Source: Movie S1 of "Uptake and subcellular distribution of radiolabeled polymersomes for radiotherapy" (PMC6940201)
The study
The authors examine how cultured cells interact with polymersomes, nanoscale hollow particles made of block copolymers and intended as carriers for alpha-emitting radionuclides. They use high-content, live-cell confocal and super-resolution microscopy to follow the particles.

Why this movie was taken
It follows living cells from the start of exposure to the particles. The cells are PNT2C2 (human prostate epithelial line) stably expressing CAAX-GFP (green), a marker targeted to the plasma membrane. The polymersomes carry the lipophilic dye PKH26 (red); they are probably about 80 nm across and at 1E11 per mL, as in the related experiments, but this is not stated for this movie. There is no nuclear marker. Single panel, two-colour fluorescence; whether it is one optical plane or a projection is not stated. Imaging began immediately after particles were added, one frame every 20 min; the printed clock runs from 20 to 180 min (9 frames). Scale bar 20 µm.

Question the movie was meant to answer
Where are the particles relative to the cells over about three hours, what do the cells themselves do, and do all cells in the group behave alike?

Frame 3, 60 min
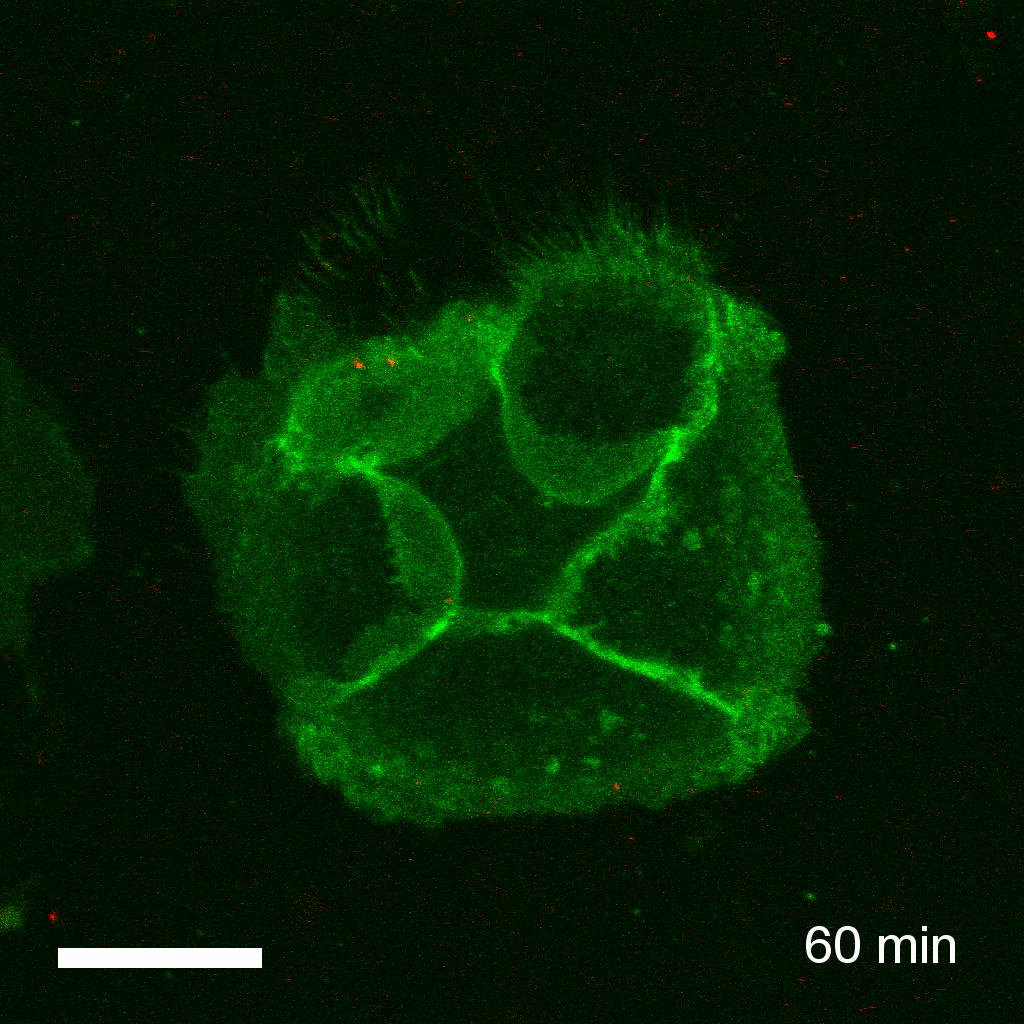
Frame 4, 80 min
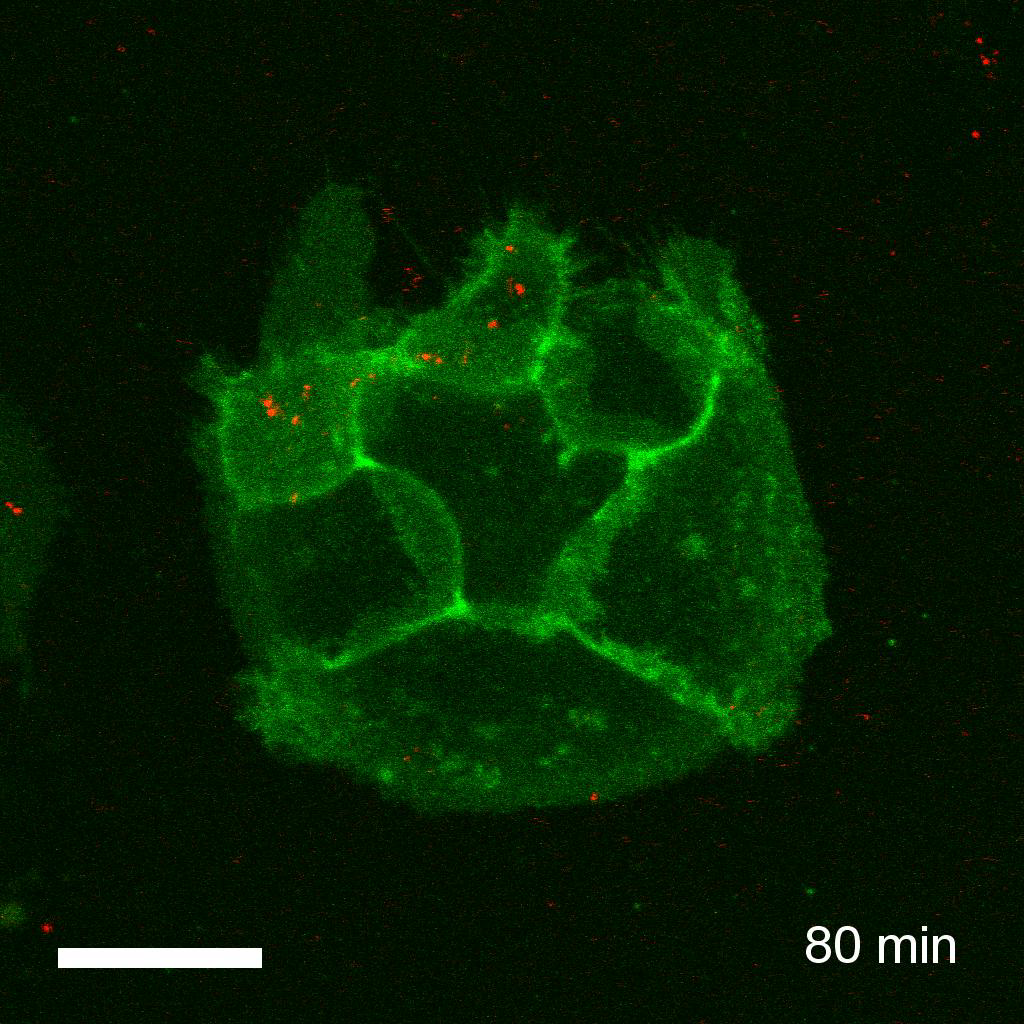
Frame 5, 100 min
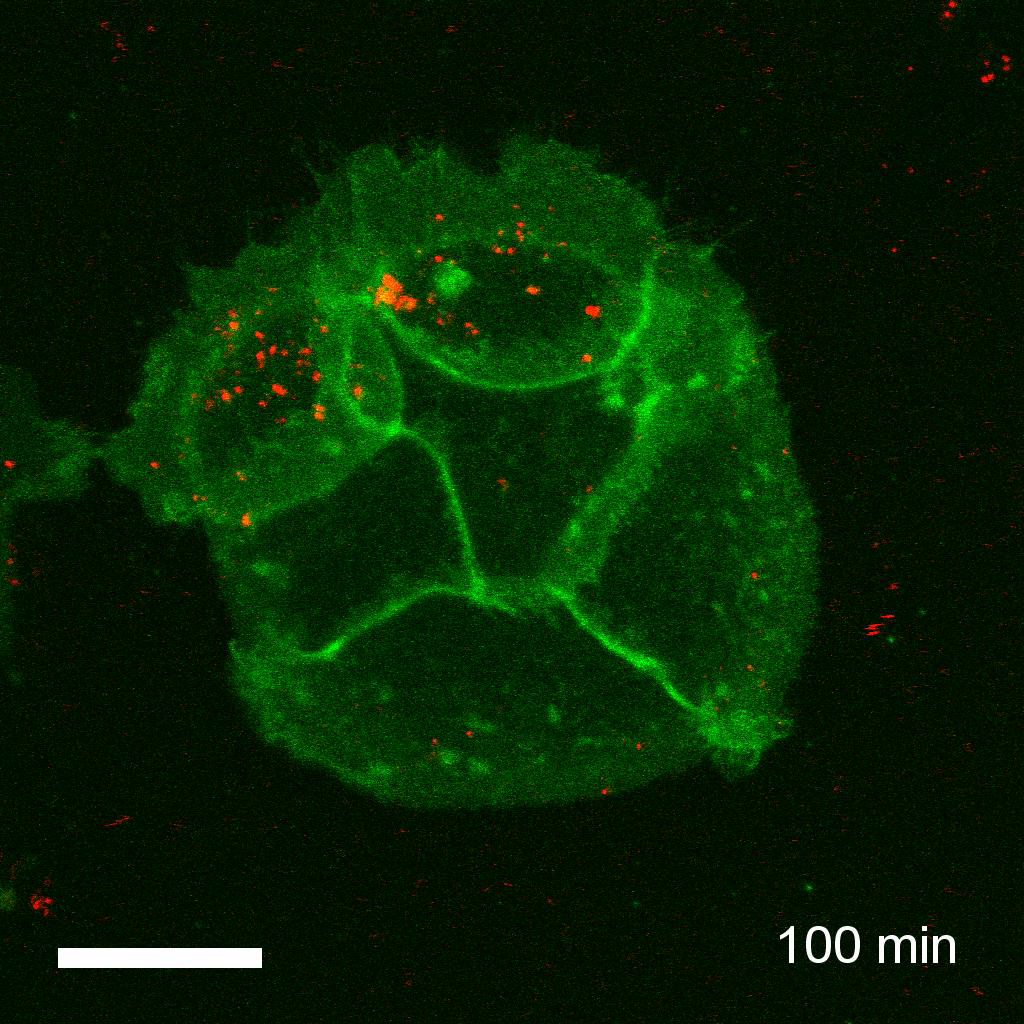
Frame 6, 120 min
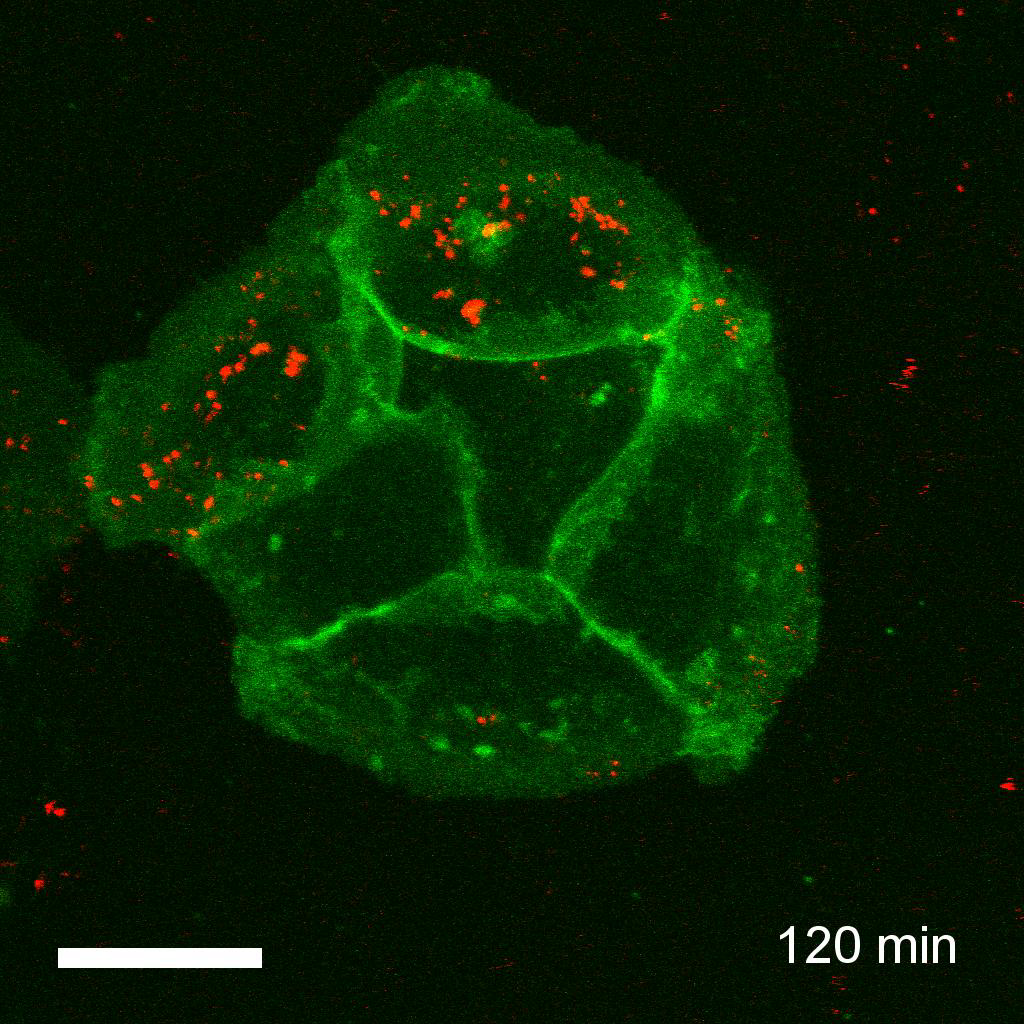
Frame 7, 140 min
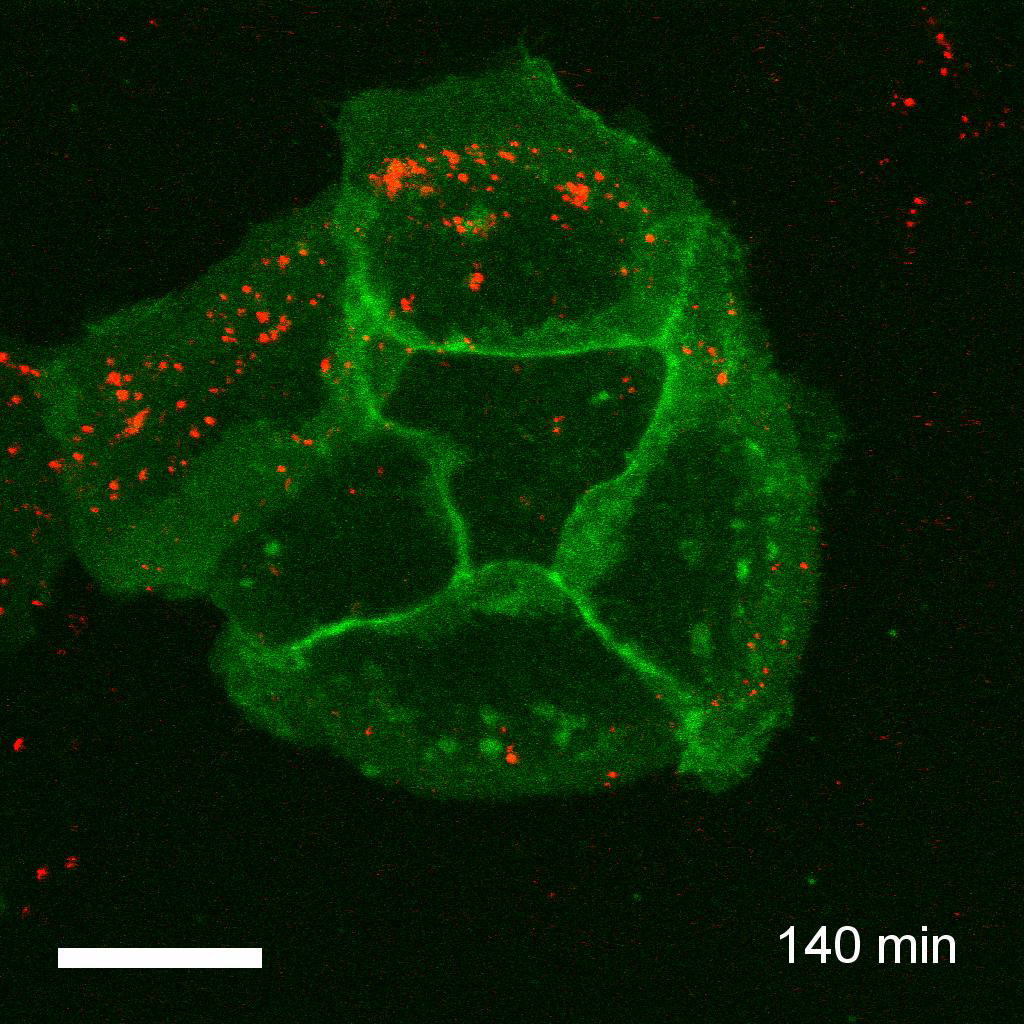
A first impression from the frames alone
PKH26 loading in the island follows recent probable division. Seen: no cell is clearly loaded at 20-40 min. PKH26 then builds up in the first cell and its two presumed daughters from 60-100 min, and in two newcomers that are already loaded when outlined at 160 min. At 180 min the notes count 7-15 spots per 100 µm² in the presumed daughters and 1-3 in the four cells that stayed spread. The repeat in a second, later pair makes this more than one odd cell. Known: in other cells clathrin-mediated endocytosis stops early in mitosis and recovers in late anaphase. Inference: recovery of endocytosis, fast respreading or a taller rounded surface could open a window of high capture. Rivals: all four loaded cells lie on the side where outside particles are denser, and a loaded cell outside the island shows no division.

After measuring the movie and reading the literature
Freshly divided cells carry more nanoparticles
In one island of human prostate cells, four cells from two apparent divisions end up with about four times as many polymersome spots per area as four undivided island cells, as the source paper already says; a ninth cell outside the island is also loaded with no division seen, so the cause stays open.

Six cells form the island at the start. The upper-left cell rounds with retraction fibres at 40-60 min, and two outlines replace it by 80 min. Its neighbour is round at 60-80 min, unresolved at 100-140 min, and two small cells stand near its place at 160 min. These are presumed divisions: there is no nuclear marker, though the authors also call the two upper cells mitotic.

The loading difference is there. Four of four presumed daughters are loaded and none of the four undivided island cells reaches their density: 164 spots in 2198 µm² against 37 in 2083 µm², or 4.2-fold. The order survives three thresholds.

The tests that would settle the cause cannot be run: no nuclei, no z-stack, no surface quench. One that could be run came out partly against. In the outer 8 µm of the free edge, the top daughter at 100-140 min and the smallest daughter at 160-180 min hold about as many spots as the undivided right cell. The contrast lies further in, at 8-16 µm, where the first pair has 5-9 spots per 100 µm² and the right and bottom cells 0-1. And a ninth cell, cut by the left frame edge, loads to 8.5 at 140 min with no division in view, although little of it is visible.

The timing still says something. The first cell has 3 spots at 60 min; its daughters 11 at 80, 53 at 100 and 119 at 180. The second has none while round. Part of the early jump may be particles from the top of a tall cell coming into view as it flattens. But from 140 to 180 min the first pair's area is steady and its spots still rise from 81 to 119. Local supply is weak as a cause for that pair at 100-140 min, since resolved particles beside it were fewer than beside the right cell; for the second pair supply is a serious rival.

Clathrin endocytosis is known to stop in early mitosis and return in late anaphase. That fits the timing but not the excess over undivided cells; the mechanism is untested. Movies S2-S6 offer no division for a repeat.

The main finding is the paper's own: its abstract, Results and Discussion state it from this movie, without counts or a figure. What is left is a refinement of timing, with its rate measured in one division only.

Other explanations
1. Particle supply or cell position (about 20% as main cause). For: upper background is denser at 80 min and at the end (top right 2.3 per 100 µm²; 2.6 beside UR1); edge bands of T at 100-140 min and of UR2 match the right cell; the left-edge cell, on the upper left side, loads too. Against: fewer resolved particles beside L and T than beside the right cell at 100-140 min; 8-16 µm inside, L and T are far above the right and bottom cells. Unresolved single particles cannot be counted.
2. Optical sampling or capture on the top of a tall cell seen after flattening (about 15% as main cause, likely a contributor). For: the jump from 11 to 53 spots at 80-100 min coincides with flattening; the second pair is hidden at 100-140. Against: further gain at constant area from 140 to 180 min. No z-stack.
3. Cell-to-cell difference, spreading or motility unrelated to division (about 10%). For: the left-edge cell, spread throughout in view, reaches 8.5 at 140 min, though most of it and its earlier history are out of frame; Figure 1B shows loaded PNT2C2 cells with interphase nuclei. Against: both apparent lineages are high and all four undivided island cells are low.
4. Bleed-through, bleaching or splicing: not supported.

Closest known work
PMC6940201 (source, opened) is the nearest: same movie, same claim. Left as new: counts, and that spots appear on leaving division rather than 'at the point of mitosis'.
PMC9301890 (opened): Tat/pDNA-Ca particle uptake by macropinocytosis persists in M and is high in S phase in Skov3 and Cos7 cells; differs in particle and in not following daughters.
PMC4897711 (opened): cites uptake rank G2/M > S > G0/G1 and raises folate-particle uptake by docetaxel arrest; differs in using arrest.
PMC3924242 (opened): clathrin endocytosis stops after prophase and resumes in late anaphase; gives timing, no excess over interphase.
PMC2198941 (opened): volume and surface recover before abscission as recycling restarts; no particles.
PMC4199777 (abstract only): uptake rises after trypsin detachment; different cause.

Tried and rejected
Thresholds 40, 60, 100: group order unchanged. Free-edge matching: partly against; T (100-140 min) and UR2 do not exceed the right cell in the outer 8 µm, while L and T do at 8-16 µm. Hidden second pair inside the right-cell polygon: excluded by using the lower right cell, which gave 0.8-2.1 per 100 µm². Left-edge cell: first automatic mask was rough, so redone by hand; it is loaded, 8.5 at 140 min, on a small visible area. Local outside particles: lower beside L and T at 100-140, higher beside UR1 late. Diffuse red: small difference. Searches gave no direct match for post-division nanoparticle uptake, which is not proof that none exists.

